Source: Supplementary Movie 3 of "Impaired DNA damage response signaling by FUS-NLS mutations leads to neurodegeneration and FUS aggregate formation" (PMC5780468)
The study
The authors use spinal motor neurons made from human induced pluripotent stem cells of ALS patients with mutations in the nuclear localization signal of FUS, and of healthy donors, to study how these mutations affect neurons.

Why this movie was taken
To compare organelles in living axons growing through 900 µm microfluidic channels, at 21 days in vitro. Left column: distal, next to the channel exit; right column: proximal, next to the entry on the cell body side. Three blocks, each with rows Ctrl (healthy donor), FUS (mutant; R521C according to the matching figure) and FUS corrected (isogenic line with the mutation repaired by gene editing). Blue: Mitotracker Deep Red, mitochondria. Yellow: Lysotracker Red, lysosomes. Bottom block: JC-1, mitochondrial membrane potential, red where intact ("active"), green where compromised ("inactive"). Colours are display colours. Widefield imaging; the printed clock runs from 0.0 to 119.4 s, about 0.6 s per frame. Scale bar 10 µm.

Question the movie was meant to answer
Do the movement of mitochondria and lysosomes and the mitochondrial membrane potential differ between the three lines, and between the two axon positions?

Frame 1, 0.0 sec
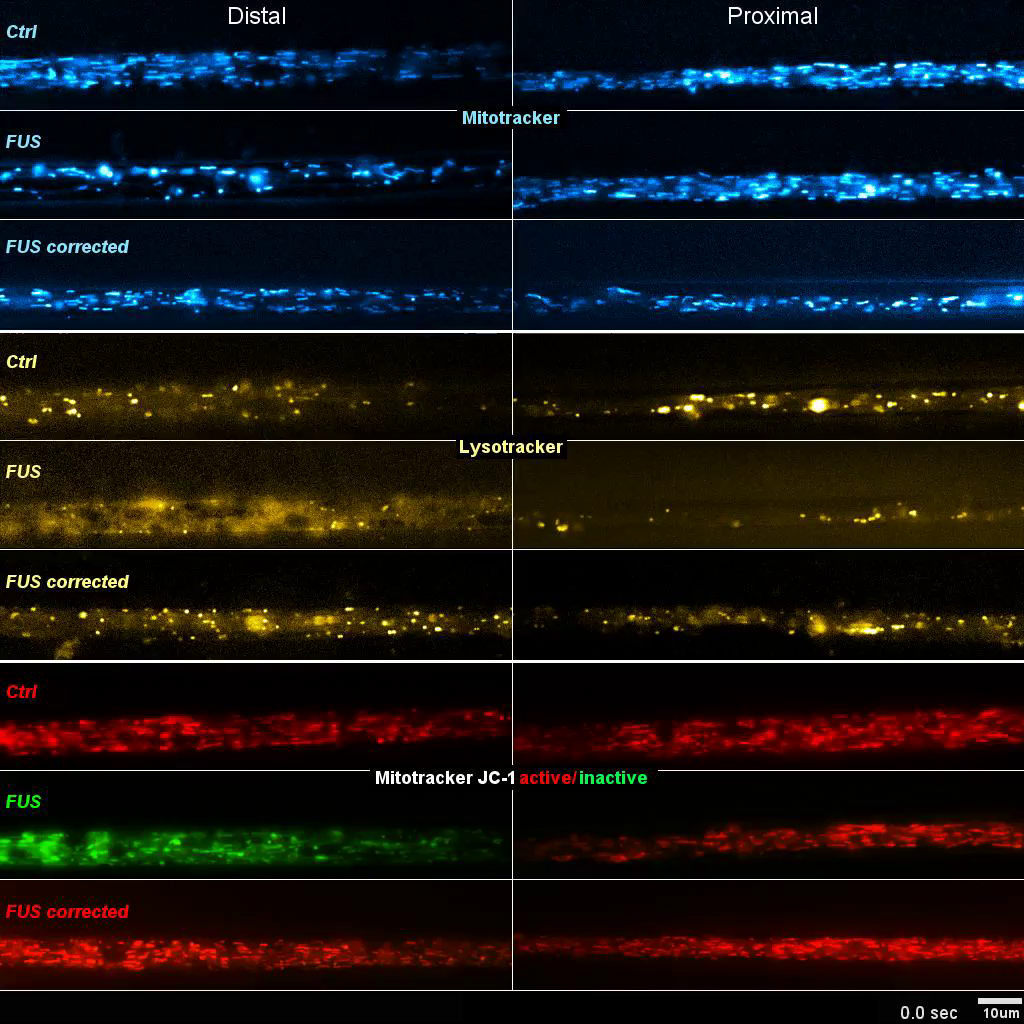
Each channel holds a bundle of motor axons that must be supplied over hundreds of micrometres from cell bodies beyond the proximal entry. In axons generally, kinesins carry mitochondria and other organelles outward along microtubules, while dynein brings lysosomes and late endosomes back; mitochondria pause often to supply ATP and buffer calcium. FUS is a mainly nuclear RNA-binding protein, and damage to its nuclear localization signal leaves more of it in the cytoplasm. The experiment asks whether this disturbs organelle traffic and mitochondrial potential, and whether distance from the soma matters.

At time zero the mutant already differs at its distal end. Its mitochondria are sparser there, with rounded, swollen-looking bodies or clusters among the rods, whereas control and corrected axons hold mostly slender mitochondria aligned with the axon. Distal mutant JC-1 is shown in its low-potential form, while every other bundle shows the high-potential form, including the mutant's own proximal axons. Distal mutant Lysotracker is mostly diffuse haze with small, faint puncta, against bright, distinct acidic vesicles in control and corrected axons; out-of-focus light may add to the haze. Proximally, mutant mitochondria are dense and rod-like, so the defect is probably distal rather than axon-wide. Motility cannot be judged from one frame.

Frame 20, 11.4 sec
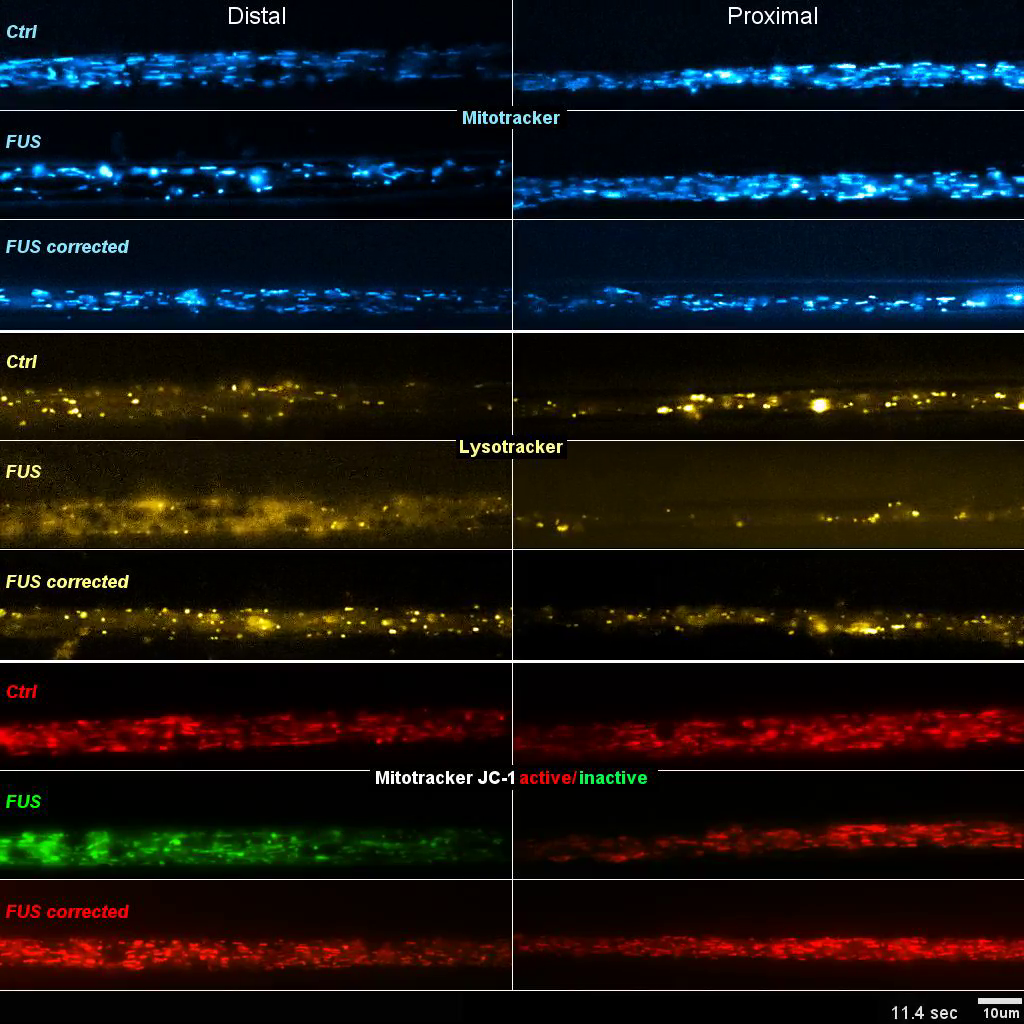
Over these 11 seconds, organelle traffic separates the distal mutant axons from the rest. Its mitochondria, both the swollen bodies and the rods between them, make at most local shifts of a few micrometres, and the haze and Lysotracker puncta hardly move. In distal control axons, by contrast, one mitochondrion travels about 12 µm past docked neighbours and another sets off the opposite way; about 1 µm/s is a typical microtubule-motor pace. Acidic vesicles redistribute too, with several now lined up along one edge of the bundle, and some corrected vesicles shift while others stay parked. With no soma-facing end marked, kinesin and dynein runs cannot be told apart.

Proximally, transport works in mutant axons: a small acidic vesicle in the sparse stretch passes a parked one and covers about 10 µm toward the denser vesicle chain, and mitochondria change position. The large acidic body in proximal control axons stays still, so pausing alone is not pathological.

Distal mutant JC-1 stays in its low-potential form and nearly immobile. Low ATP could stall motors, but failed transport could equally starve mitochondria; this interval cannot order them.

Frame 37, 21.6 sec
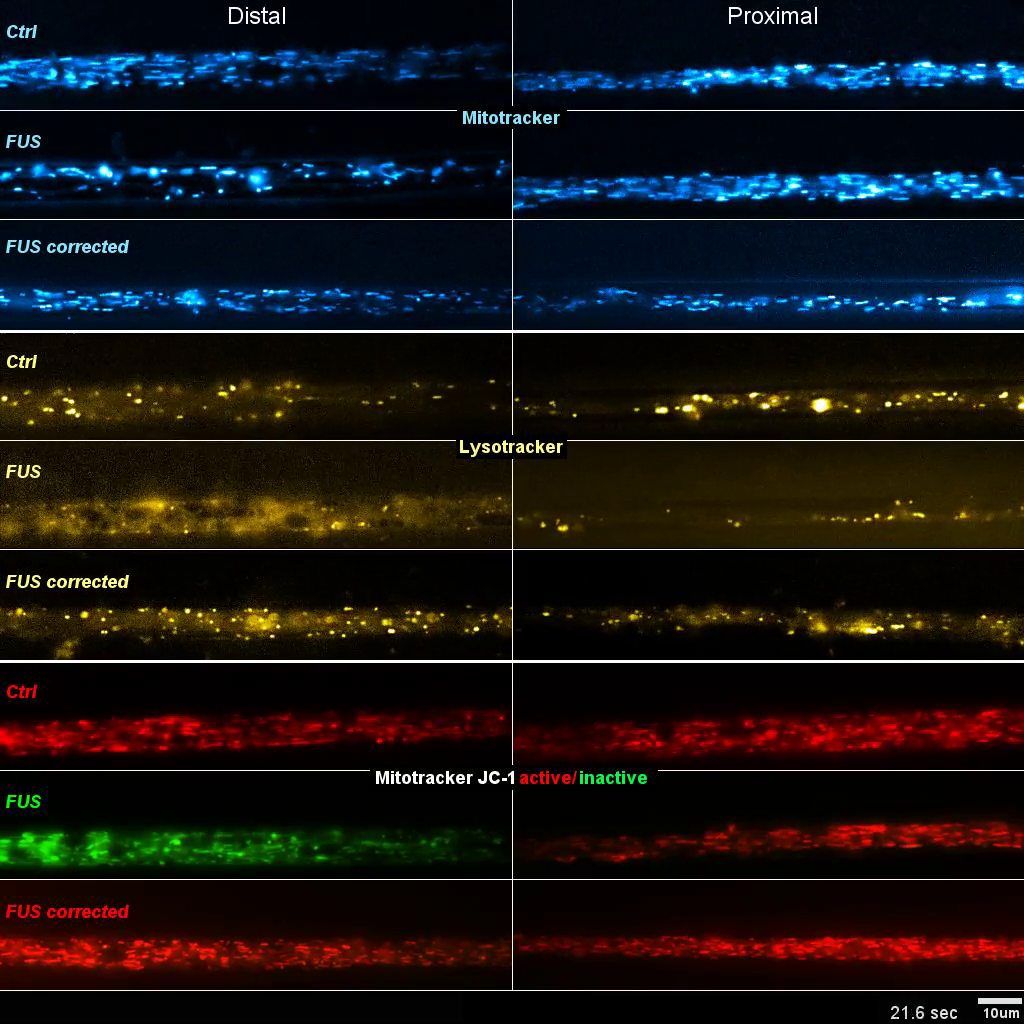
Lysosome traffic continues in distal control axons, where the vesicles lined up along one bundle edge have dispersed, so that row was a passing snapshot, not a docking site. One control vesicle runs about 25 µm against the prevailing stream, at roughly 2.6 µm/s. Since axon microtubules usually share one polarity, opposite runs suggest that both kinesin and dynein work in this bundle. Corrected distal axons also rearrange small vesicles around a central acidic cluster that stays put. Distal mutant axons show no comparable exchange.

In proximal mutant axons, the small vesicle keeps crossing the sparse stretch, covering another 9 µm to reach a parked vesicle. That one creeps less than 1 µm and a second stays still, so running and parked pools coexist.

Most mitochondria are docked in every line, but some travel: a rod in distal control axons advances about 15 µm, and two in proximal mutant axons cover about 13 µm each at 1.3 µm/s. Distal mutant mitochondria make no such run. The JC-1 difference persists without visible recovery or spread, suggesting an established state rather than a collapse under way.

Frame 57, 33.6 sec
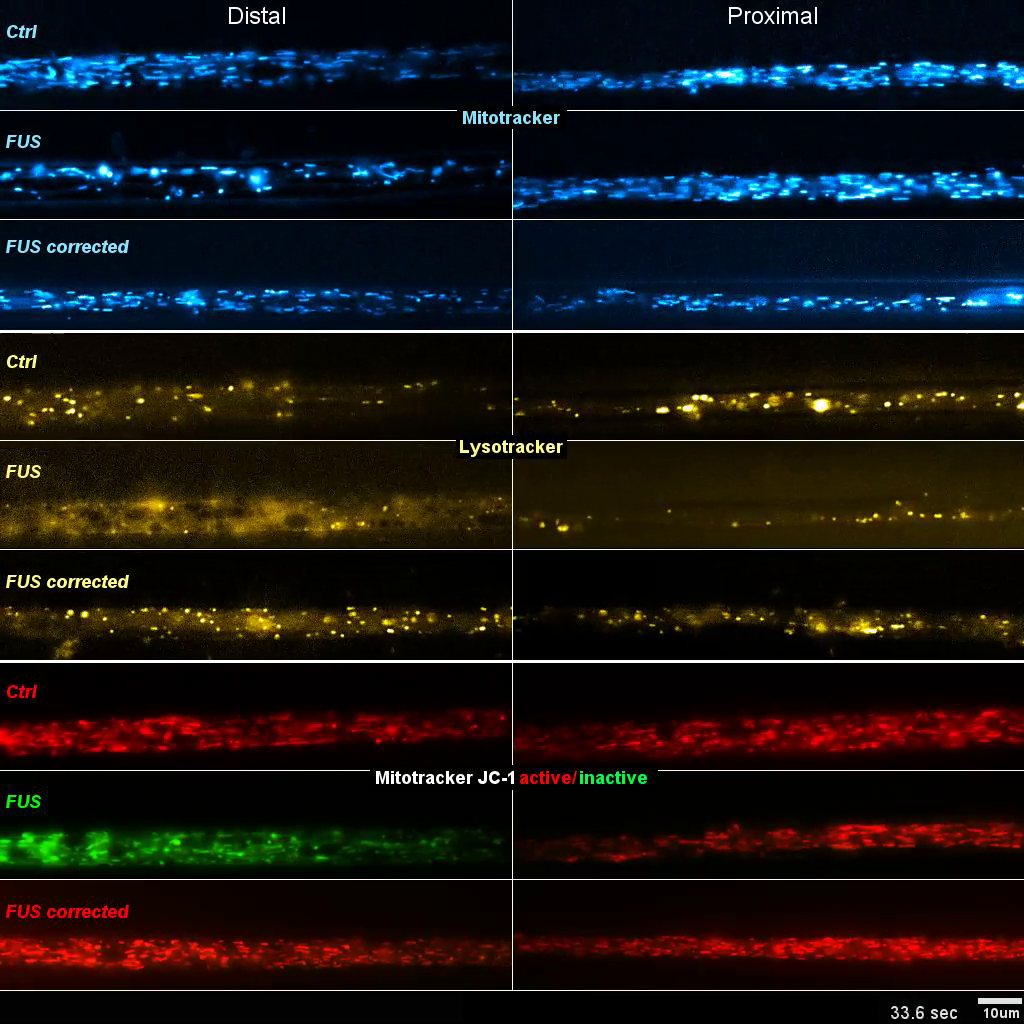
Distal control axons now show a likely example of processive lysosome traffic. An acidic vesicle beside a nearly stationary neighbour moves little at first, then pulls away, covering roughly 5-6 µm in all, mostly in the second half of the interval. That pace, about 1 µm/s, fits a microtubule motor run after a pause better than passive drift, since the neighbour stays behind. Without a marked soma-facing end the movie cannot tell dynein from kinesin.

Corrected distal axons also rearrange small vesicles along the bundle edge around their persistent acidic cluster. In distal mutant axons the haze and puncta stay nearly in place. Proximally, the small mutant vesicle passes its parked neighbour and gains about 9 µm toward the chain, while two isolated ones remain parked, so the machinery works near the soma.

Mitochondria give the same contrast. A rod in proximal mutant axons travels about 18 µm and one in distal control axons about 15 µm, whereas distal mutant mitochondria barely shift. JC-1 still separates distal mutant mitochondria from all others, with no sign of repolarization.

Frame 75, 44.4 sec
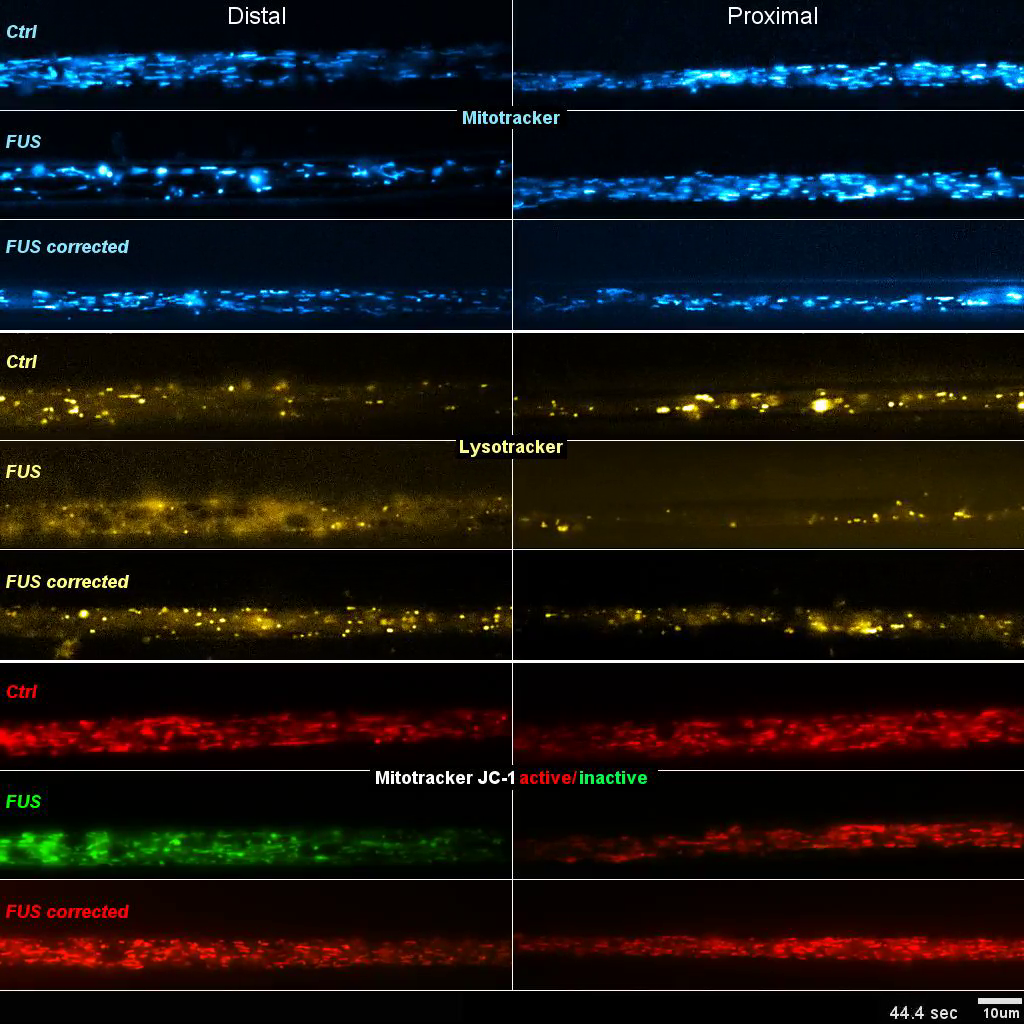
Lysosome traffic in distal corrected axons brings two acidic vesicles together. The trailing vesicle closes about 3 µm in under 4 seconds on a neighbour that barely moves, at close to 1 µm/s, a pace typical of a microtubule motor. They then stay together as one larger, brighter spot until the interval ends. Docking or fusion could explain this, and fusion is a normal step in lysosome maturation, but two vesicles overlapping in neighbouring axons would look the same in widefield. In distal control axons, the vesicle that left its neighbour now runs with others in a loose convoy, advancing about 16 µm at 1.5 µm/s past parked vesicles.

Distal mutant lysosomes show no comparable run, and the mitochondria, including the swollen ones, barely move. In proximal mutant axons, the small vesicle finishes crossing the sparse stretch, covers almost 10 µm and reaches the edge of the chain. It has now travelled nearly 40 µm at roughly 0.8 µm/s with brief slowing, strong evidence for working motors near the soma; a mitochondrion there also advances about 12 µm.

Mitochondrial potential does not visibly change, so this traffic proceeds against stable JC-1 states.

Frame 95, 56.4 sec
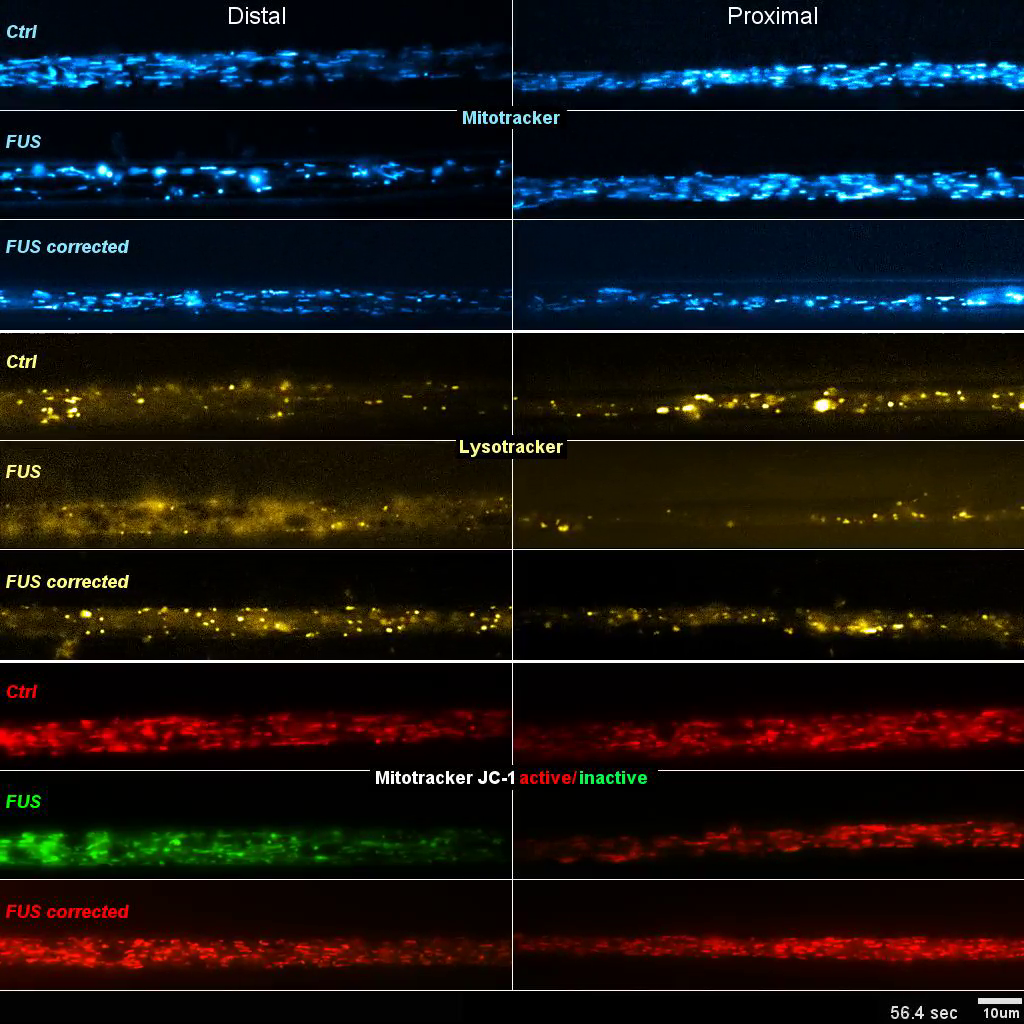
Lysosome traffic in distal control axons carries the convoy into and through a group of parked vesicles. Its members come together with the parked ones from about 50 s, so several acidic vesicles crowd one short stretch, but they keep advancing, about 18 µm over the interval at roughly 1.5 µm/s. The crowd is therefore moving cargo overtaking parked cargo, probably in neighbouring axons, more than a shared stopping site.

In distal corrected axons, the large spot formed by the earlier encounter stays nearly in place for all 12 seconds. This makes a brief crossing less likely and favours docking, fusion or joint parking. In the central cluster, parked until now, the brightest acidic material appears about 4-5 µm along the bundle in the last few seconds. One member may have started a motor run near 1 µm/s, although a vesicle arriving from another focal plane could look similar.

Distal mutant axons show no comparable regrouping; their haze, most puncta and the swollen mitochondria hold position. Proximal mutant vesicles still rearrange within their chain, and a mitochondrion there runs another 13 µm. JC-1 states remain unchanged, so the distal defect looks sustained on this timescale.

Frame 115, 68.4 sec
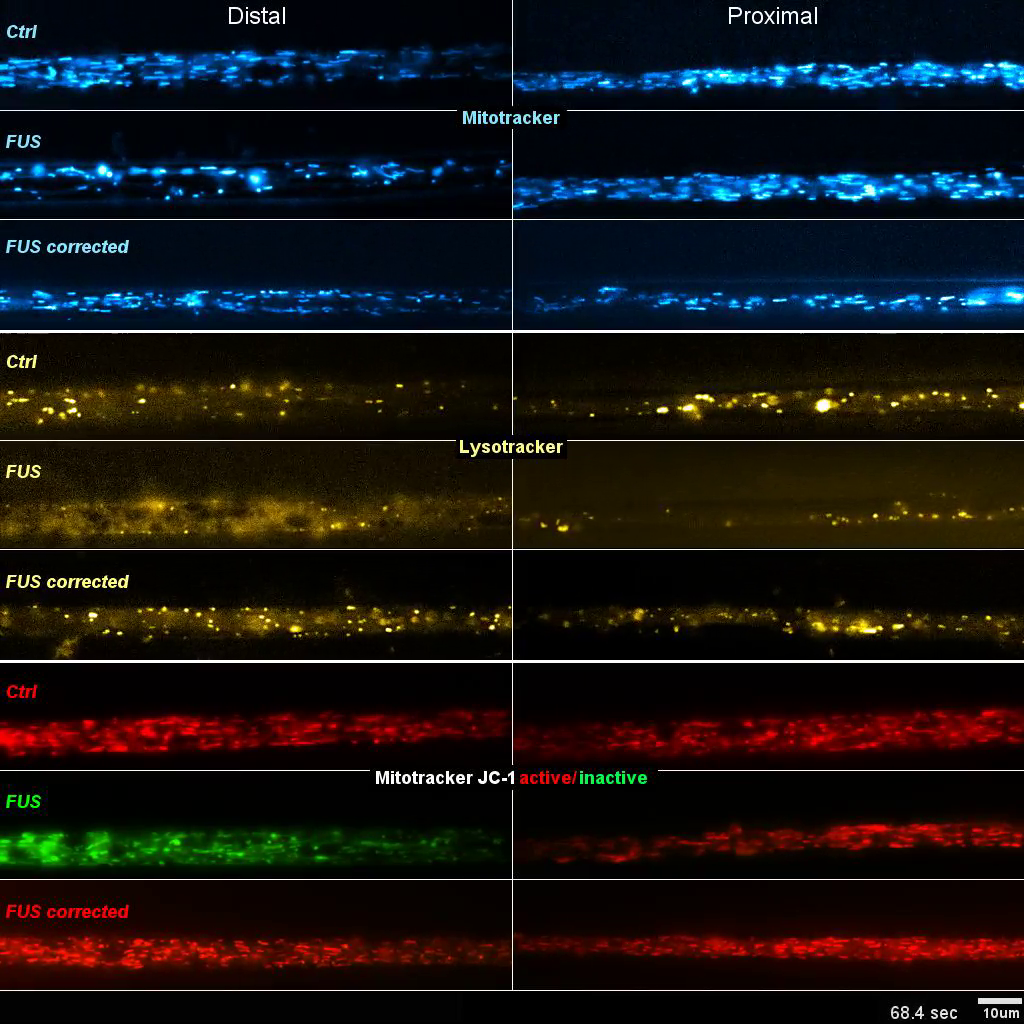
Lysosome traffic in distal control axons now loosens the crowd. The convoy runs on beyond the parked vesicles toward one end of the view, and its first members leave it, while the parked ones stay behind. The crowding was therefore a passing convoy, not a lasting docking site.

In distal corrected axons, the large acidic spot stays compact and lies only about 1-1.5 µm further along. This fits fused or docked vesicles edging along together, although independent overlap remains possible. The brightest material of the central cluster lies about 3 µm further along than at 56 s. If it is the same vesicle, it averaged roughly 0.3 µm/s, suggesting a motor run broken by pauses rather than the steady run near 1 µm/s I suggested earlier.

Distal mutant axons again show no comparable exchange; their puncta and swollen mitochondria largely hold position. In proximal mutant axons, a small vesicle emerges at about 63 s from the bright group at the far end of the sparse stretch and moves about 5 µm toward the chain, while its isolated neighbours stay parked. A mitochondrion there covers about 15 µm. JC-1 states do not change, so neither traffic nor its absence is accompanied by a visible potential shift.

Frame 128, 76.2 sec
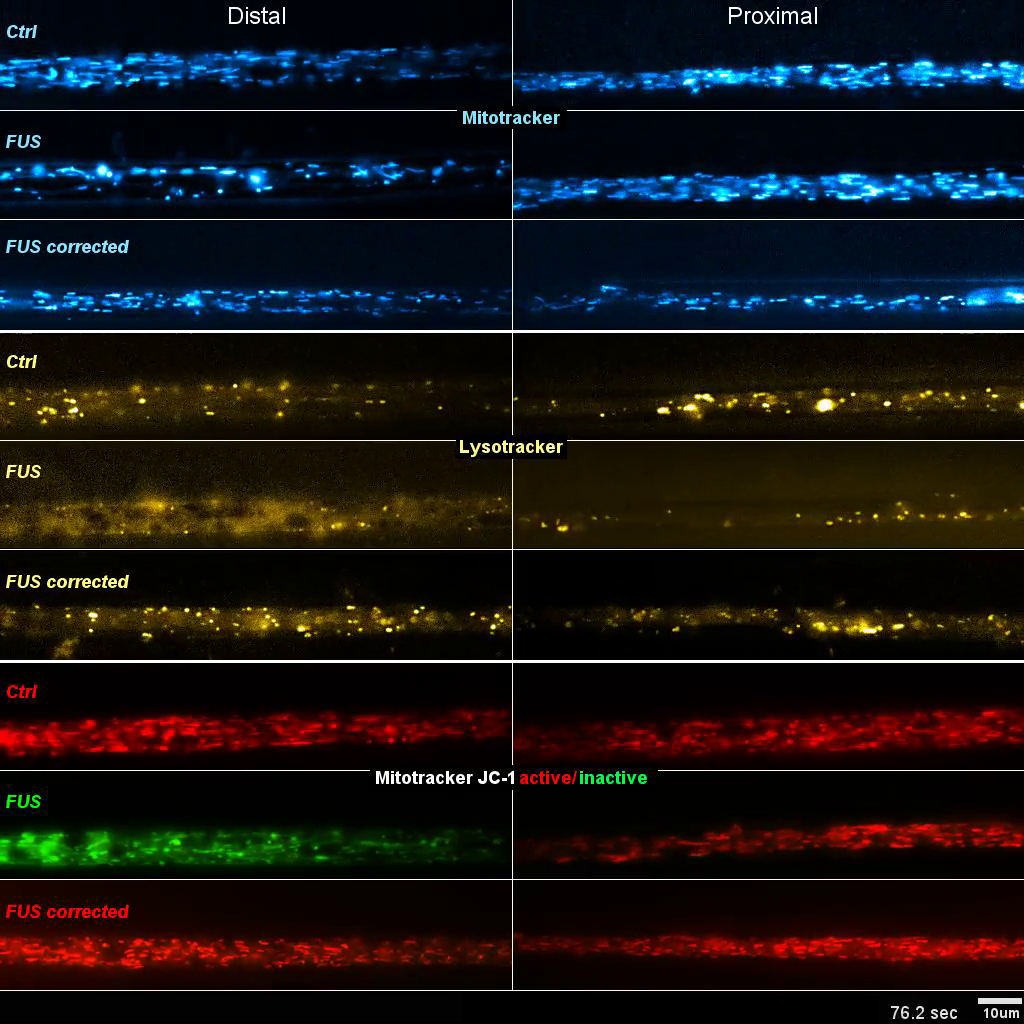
Two acidic vesicles now move in opposite directions in the sparse stretch of proximal mutant axons. One leaves the edge of the chain at about 70 s and covers about 3 µm away from it. The other, which emerged from the far group before 68 s, continues about 4 µm toward the chain. Parked vesicles lie between them, so neither movement is drift of the bundle. With axon microtubules usually of one polarity, opposite runs suggest that both kinesin and dynein work near the mutant soma.

In distal control axons, the last of the convoy leaves the view, and two vesicles start away together from near a parked neighbour, gaining about 5 µm. The large spot in corrected axons hardly shifts, so parking fits it better than a continuous motor run.

Distal mutant swollen mitochondria and most puncta stay put, while a mitochondrion in proximal mutant axons runs about 11 µm. JC-1 states persist everywhere, including in proximal mutant axons.

